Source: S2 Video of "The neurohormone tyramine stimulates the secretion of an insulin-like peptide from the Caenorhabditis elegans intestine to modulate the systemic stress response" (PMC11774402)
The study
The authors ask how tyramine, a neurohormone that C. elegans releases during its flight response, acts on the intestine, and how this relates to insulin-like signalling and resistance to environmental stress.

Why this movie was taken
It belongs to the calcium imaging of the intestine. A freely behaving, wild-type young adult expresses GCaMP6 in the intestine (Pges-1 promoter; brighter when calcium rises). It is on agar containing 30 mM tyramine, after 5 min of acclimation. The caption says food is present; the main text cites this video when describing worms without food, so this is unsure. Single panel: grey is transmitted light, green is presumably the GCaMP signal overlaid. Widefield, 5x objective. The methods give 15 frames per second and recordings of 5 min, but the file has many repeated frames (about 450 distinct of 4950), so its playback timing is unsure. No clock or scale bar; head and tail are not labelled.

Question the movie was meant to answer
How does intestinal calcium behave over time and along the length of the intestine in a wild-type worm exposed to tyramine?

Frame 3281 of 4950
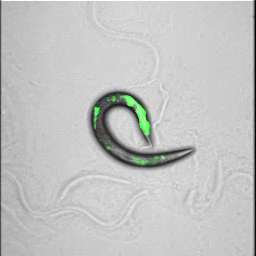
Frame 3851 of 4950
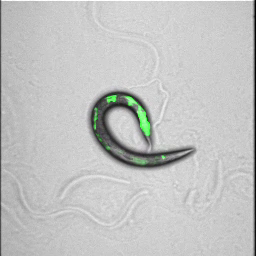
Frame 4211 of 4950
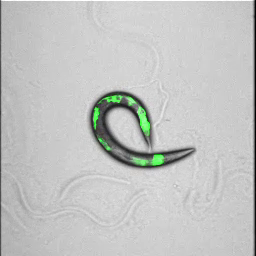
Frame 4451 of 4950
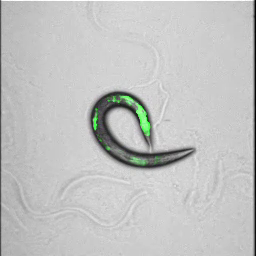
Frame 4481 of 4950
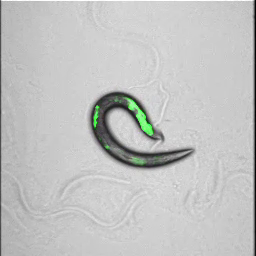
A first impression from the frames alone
A fixed point-like calcium focus at the front edge that sometimes fails and sometimes precedes firing. Frames: an isolated bright spot ahead of the faint rear stripe appears at 3273 and at what looks like the same place at 3851, about 580 file frames later. The notes report that the first spread slightly and died, while the second was followed by a full block at 3914. Inference: this looks like a localized initiation site with a threshold, similar to a calcium puff that may or may not recruit the whole cell. Clustered IP3 receptors, or one more excitable int1 cell or the pharynx-intestine junction, could cause it. The usual pacemaker is posterior, so an anterior ignition point would be unexpected.

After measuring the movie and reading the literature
Worm gut's front cells fire from a spot
In one worm exposed to tyramine, 8 of 14 calcium events in the foremost gut cells began as a small spot at the same place on their head-side edge and then usually spread backward, and once the spot died out without firing the whole group.

The foremost ring of gut cells, int1, lies against the pharynx. Normal gut calcium waves start at the tail and run forward. The first reader saw a bright point at int1's head-facing edge twice, once failing and once preceding a full firing, and read it as an ignition site with a threshold.

What is not tested comes first. Cell identity, receptors and a tyramine cause cannot be judged at 5x; the food control S1 could not be read; and the threshold idea rests on one failure.

The observation itself holds. At 3259 one 2-pixel block at (162,156) brightens alone, peaks at 3286, creeps back along one side and fades by about 3376; no full firing comes until 3484. At 3844 the same block lights, crosses the ring by 3871 and fills it by about 3910. Of 14 events in the movie, 8 begin at this point, 2 are already spread from the same corner, 2 begin at a second front-edge point and 2, at 523 and 3484, start diffusely. The site is preferred, not fixed. In 11 of 12 measured firings the front rises before the back. With final brightness held constant, onset still follows distance from the first pixel in 12 of 13 events, which argues against an even rise crossing a display floor. The exception is 2647. Raw data would be needed to exclude a hidden rise.

In this worm the rest of the gut ripples about every 165 file frames while int1 fires every 225-396, with no detectable phase-locking; with 11-12 events this is suggestive only. Tail movement does not explain most onsets, though it did precede the one at 3844.

In other single worms, the front leads in 7 of 7 firings in S4 (tyra-3) and leads the middle of int1 in 8 of 9 in S3 (wild type), where int2 rises as early or earlier. In S5 (itr-1) int2 fires first and the int1 front leads only slightly. A search that recovers the failure at 3259 confirmed none in S3-S5.

I conclude that a local start at the int1 margin is likely, and that its failure is real but seen once. 'Puff' is the wrong word for something probably 10-20 um wide and lasting seconds.

The source paper says waves start at multiple sites and travel both ways, citing this video, and Fig 5B shows the anterior stripe flashing separately. S8 Fig cannot resolve it. The point start and failure are not described in what I read. Backward spread from int1 is known in dying worms. This is a new case of a known kind; two older calcium-wave papers could not be read.

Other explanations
1. Even rise with the spot as the brightest pixel over the display floor (10%): the partial-correlation test goes against it in 12 of 13 events, and the bright area moves backward; a rise below the floor is invisible, so not excluded.
2. Gut particle or autofluorescent body (2%): against, it appears and vanishes in place and grows into the whole block.
3. Codec or overlay artefact (3%): coarsens shape, but events span many distinct images and front starts recur in separate files.
4. Tail touch or contraction as trigger (5%): the tail moved at about 3817-3853, just before the second spot, which favours it there; no motion near 3259 or most onsets; peak correlation 0.16.
5. Arrival of the body wave, with the front edge merely most sensitive (20% for S2, likely in S3-S5): int1 fires with the body wave in those three. This concerns timing and is compatible with a local site, so it overlaps the best explanation.
6. Pharyngeal or valve signal (10%): cannot be excluded at 5x.

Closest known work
Nearest opened: PMC11774402, same movie: multiple initiation sites and both directions under tyramine. Left as new: the sub-block focus at the int1 front edge (8 of 14 events), its backward spread within int1, and one failure.
PMC3720247 (opened): at death calcium rises first in int1/int2 and spreads backward through INX-16; same place and direction, but one lethal wave rather than repeated firing in a live worm.
PMC9374441 (opened): normal waves run posterior to anterior.
PMC13675006 / PMC12621888 (abstract only): INT1 is a translationally distinct compartment; no calcium result in the abstract.
PMC2409367 (abstract only): TRPM channels and intestinal calcium waves.
Nehrke 2008 and Peters 2007 (seen only as references) could describe anterior initiation; not found in searches and not read.

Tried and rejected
Leading 450 file frames are static; the field shifts before 700. The only clear earlier firing (523) starts diffusely, against the claim. Phase-locking at four body positions: none detected, 11-12 events, low power. Tail trigger: weak. First-pixel analysis in S3 picked the rear/int2 region in most firings because the box includes it and it rises as early or earlier; only half-rise profiles and images were used. In S4, 2 of 7 first-pixel sets were spread between front and rear. Candidate abortive events in S3 (3151, 3601, 4132) and S4 (4105) showed no isolated front spot on viewing; S3 4933-4942 does show one, but the file ends. Pooled failure threshold cannot be estimated from one failure. 'Fixed' and 'puff' are dropped from the first reader's wording.

